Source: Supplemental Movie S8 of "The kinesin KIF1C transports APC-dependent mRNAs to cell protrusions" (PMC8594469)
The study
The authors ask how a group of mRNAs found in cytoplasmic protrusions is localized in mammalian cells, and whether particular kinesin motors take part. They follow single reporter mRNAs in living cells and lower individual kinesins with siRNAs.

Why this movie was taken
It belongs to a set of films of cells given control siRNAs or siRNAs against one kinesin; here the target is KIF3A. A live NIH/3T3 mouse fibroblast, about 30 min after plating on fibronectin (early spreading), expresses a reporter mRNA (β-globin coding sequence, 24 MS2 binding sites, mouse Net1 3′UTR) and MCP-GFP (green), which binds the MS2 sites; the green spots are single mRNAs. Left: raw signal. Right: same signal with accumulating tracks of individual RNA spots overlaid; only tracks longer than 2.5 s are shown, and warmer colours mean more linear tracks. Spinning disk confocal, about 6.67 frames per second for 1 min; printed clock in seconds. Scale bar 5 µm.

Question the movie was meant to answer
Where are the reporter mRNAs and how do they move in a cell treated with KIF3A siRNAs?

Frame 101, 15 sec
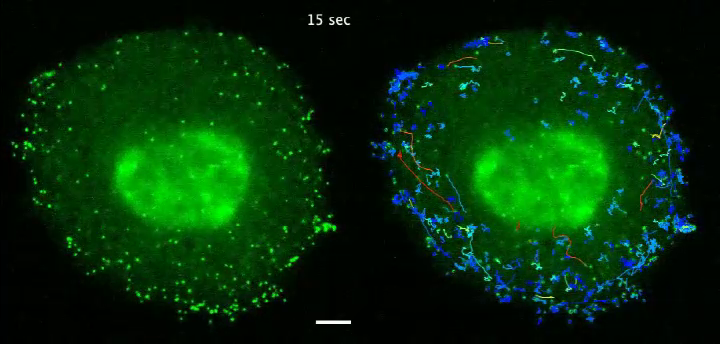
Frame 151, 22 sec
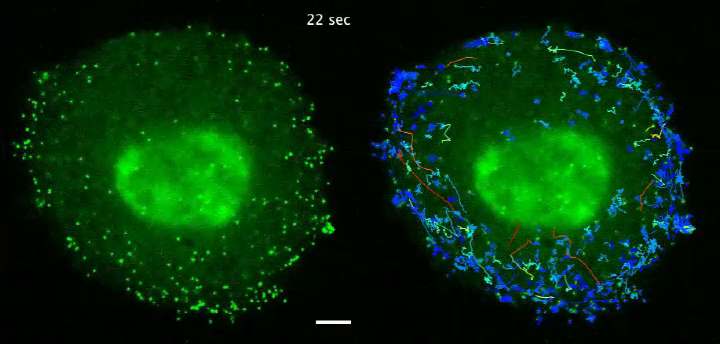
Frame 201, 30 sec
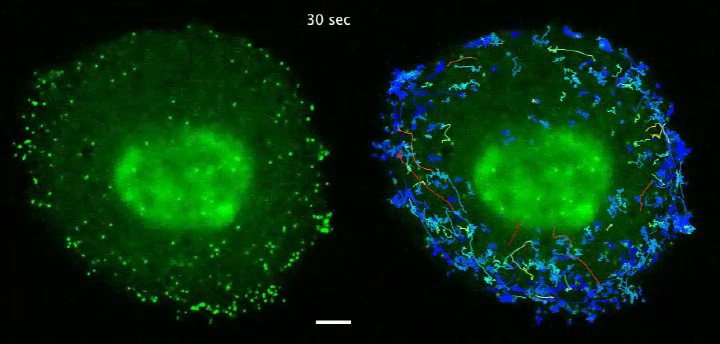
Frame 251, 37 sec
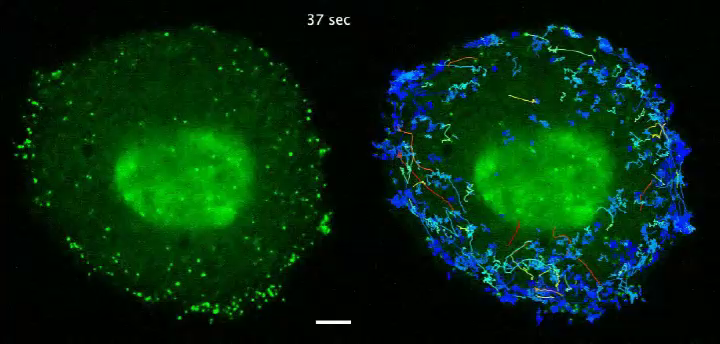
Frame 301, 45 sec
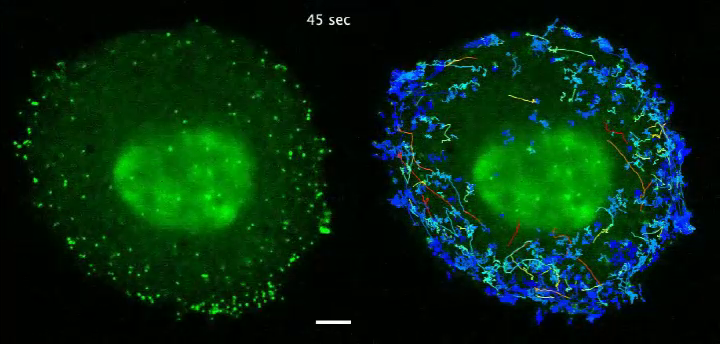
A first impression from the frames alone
A convoy of three mRNAs runs parallel to the edge and stops within about 2 µm of a common site. Seen: three mRNAs start at about 29, 32 and 34.5 s, travel 5-9 µm the same way at about 2-3 µm/s and end close together; the first stays put from about 33 s. Over the film, straight runs were mostly edge-parallel (27 of 42 in the earlier count). Inference: besides radial delivery, a circumferential system may redistribute mRNAs and concentrate them at chosen rim sites. A bundle that simply ends there would look the same.

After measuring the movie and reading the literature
Three mRNAs share a rim path; two park
In one fibroblast three single messenger RNAs ran the same way just inside the cell edge within about five seconds of each other; two parked at one spot and the third vanished short of it, which is no more than expected from busy shared tracks curving along this cell's rim.

Messenger RNAs with the Net1 3'UTR are carried by KIF1C along microtubules toward protrusions. The first reader saw three run one after another along the rim of a KIF3A-siRNA cell and stop together, and suggested a circumferential system feeding chosen rim sites.

The decisive test, stops against labelled microtubule ends or anchors, cannot be run on this film. The refuting result the reader named, stops scattered at random, is what I found over the whole film: 42 end pairs within 2 µm against 40.8 expected (p=0.42).

The runs are real, 3 of 3 by kymograph and tracker: starts at 29.3, 31.8 and 34.4 s, lengths 8.7, 7.2 and 5.2 µm, 2.2-2.7 µm/s, about 4-5 µm inside the edge, without drift. Only 2 of 3 park. They merge at one spot and separate by under a micrometre about ten frames later. The third slows about 1.7 µm short and is gone after frame 246; loss of focus, bleaching and escape cannot be told apart. A static mRNA had sat at the site before.

Nothing demands a convoy. In this cell 49 run pairs share a path, 34 the same way and 15 opposite, though some are fragments or reversals of one molecule. Close same-direction pairs number 5 against 6.8 in shuffles, and a triple this tight appears in 36% of shuffles. Two results lean the other way: path-sharing runs end together slightly too often (17 of 34 against 11.8, p=0.05), and the KIF1C-siRNA cell has 3 close pairs of either direction against 0.42 (p=0.0096). Both are small and uncorrected. On the right flank seven runs end within 2 µm of one point, a better candidate station, but picked as the largest and untested.

Edge-parallel direction is strong in 1 of 6 movies: 61 of 68 runs here against 37 expected, but 29 of 43 against 23.5 in the control and 32 of 63 against 33 in S1. I claim it for this cell only; a KIF3A cause is untested.

The paper reports the runs, speeds and dependence on microtubules and KIF1C, with tracks near the rim, but in what I opened not direction or stops. Nearest outside case opened: MAP1B mRNAs that run to the edge and stay. 3T3 microtubules can lie across the radius, though most near the margin grow toward the edge. Conclusion: independent reuse of curved tracks, about 80%, with the track's identity inferred. Rim sorting stays possible but unsupported.

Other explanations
1. Circumferential system concentrating mRNAs at chosen rim sites, about 10%. For: edge-parallel bias in this cell, two arrivals at one spot that held an mRNA before, borderline p=0.05 for shared ends; on the right flank 7 runs end within 2 µm of (319,196), 4 of them still tracked at least 10 frames later, near a bright rim cluster. That cluster was picked as the largest and has no null of its own. Against: film-wide ends at chance (p=0.42), which is the refuting result the first reader named; third mRNA lost; strong bias in 1 of 6 movies.
2. Track or bundle end at the stop site, about 25% as a detail of the best explanation. For: two stops, static residents. Against: other runs on this flank stop elsewhere or continue downstream, possibly on neighbouring tracks within the 0.86 µm half-width. Undecidable without a microtubule label.
3. Coupled or triggered convoy, about 4%. For: S6 close pairs, p=0.0096. Against: S8 triple p=0.36, pairs p=0.85, different starting points.
4. Artefact, under 2%. Against: raw panel, no drift, 3 of 3 runs by two methods.
5. KIF3A siRNA effect on direction, about 3%. One S8 cell; direction in the paper's other KIF3A cells is not reported. The paper's fraction of directed tracks is unchanged.

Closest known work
Nearest opened: PMC8594469 (source; passages, Figs 3, 4, S3): the same runs, their dependence on microtubules and KIF1C, and tracks near the rim. Left as new: only the direction count in one cell and the track-sharing and stop statistics.
PMC12002053 (opened, passages; KIF1C-CNBP): same long linear runs and metrics, speculates on peripheral anchoring; no edge-parallel analysis in passages read.
PMC11275710 (opened, passages; smLiveFISH): MAP1B mRNAs run linearly to the cell edge, pause, then stay static; same run-then-park, different mRNA, toward the edge.
PMC6698575 (opened, passages; 3T3 microtubules): 'free' microtubules nearly perpendicular to the cell radius exist, but near the margin 959 of 1148 tracks grow toward the edge. This partly supports and partly opposes rim-parallel tracks.
Abstract only: PMC5125753 (bicoid, random transport plus anchoring), PMC10256740 (MBNL motile and anchored granules with Kif1c), PMC11294625 (KIF1C condensates in protrusions).

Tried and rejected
First tracker masked much of the image as text and missed the convoy; discarded. The corrected one finds 3 of 3. At >=2.5 µm nocodazole still gives 36 short 'runs'; at >=3 µm, used later, 7; at >4 µm, 1. Rejected: bunched departures in S8; non-random stops film-wide; one rotational sense round the rim (mixed by sector). Against or weakening: S6 close pairs p=0.0096; shared ends p=0.05 in S8 (not in S1, S5, S6, S7, p 0.33 or more); 37 of 68 S8 tracks are lost at run end, only 22 stay 10 frames, so many 'stops' are losses; split tracks inflate pairs. Display scaling, pixel size and link distance differ between movies, so run counts are only roughly comparable. Thresholds were chosen after seeing the event; no multiple-test correction.

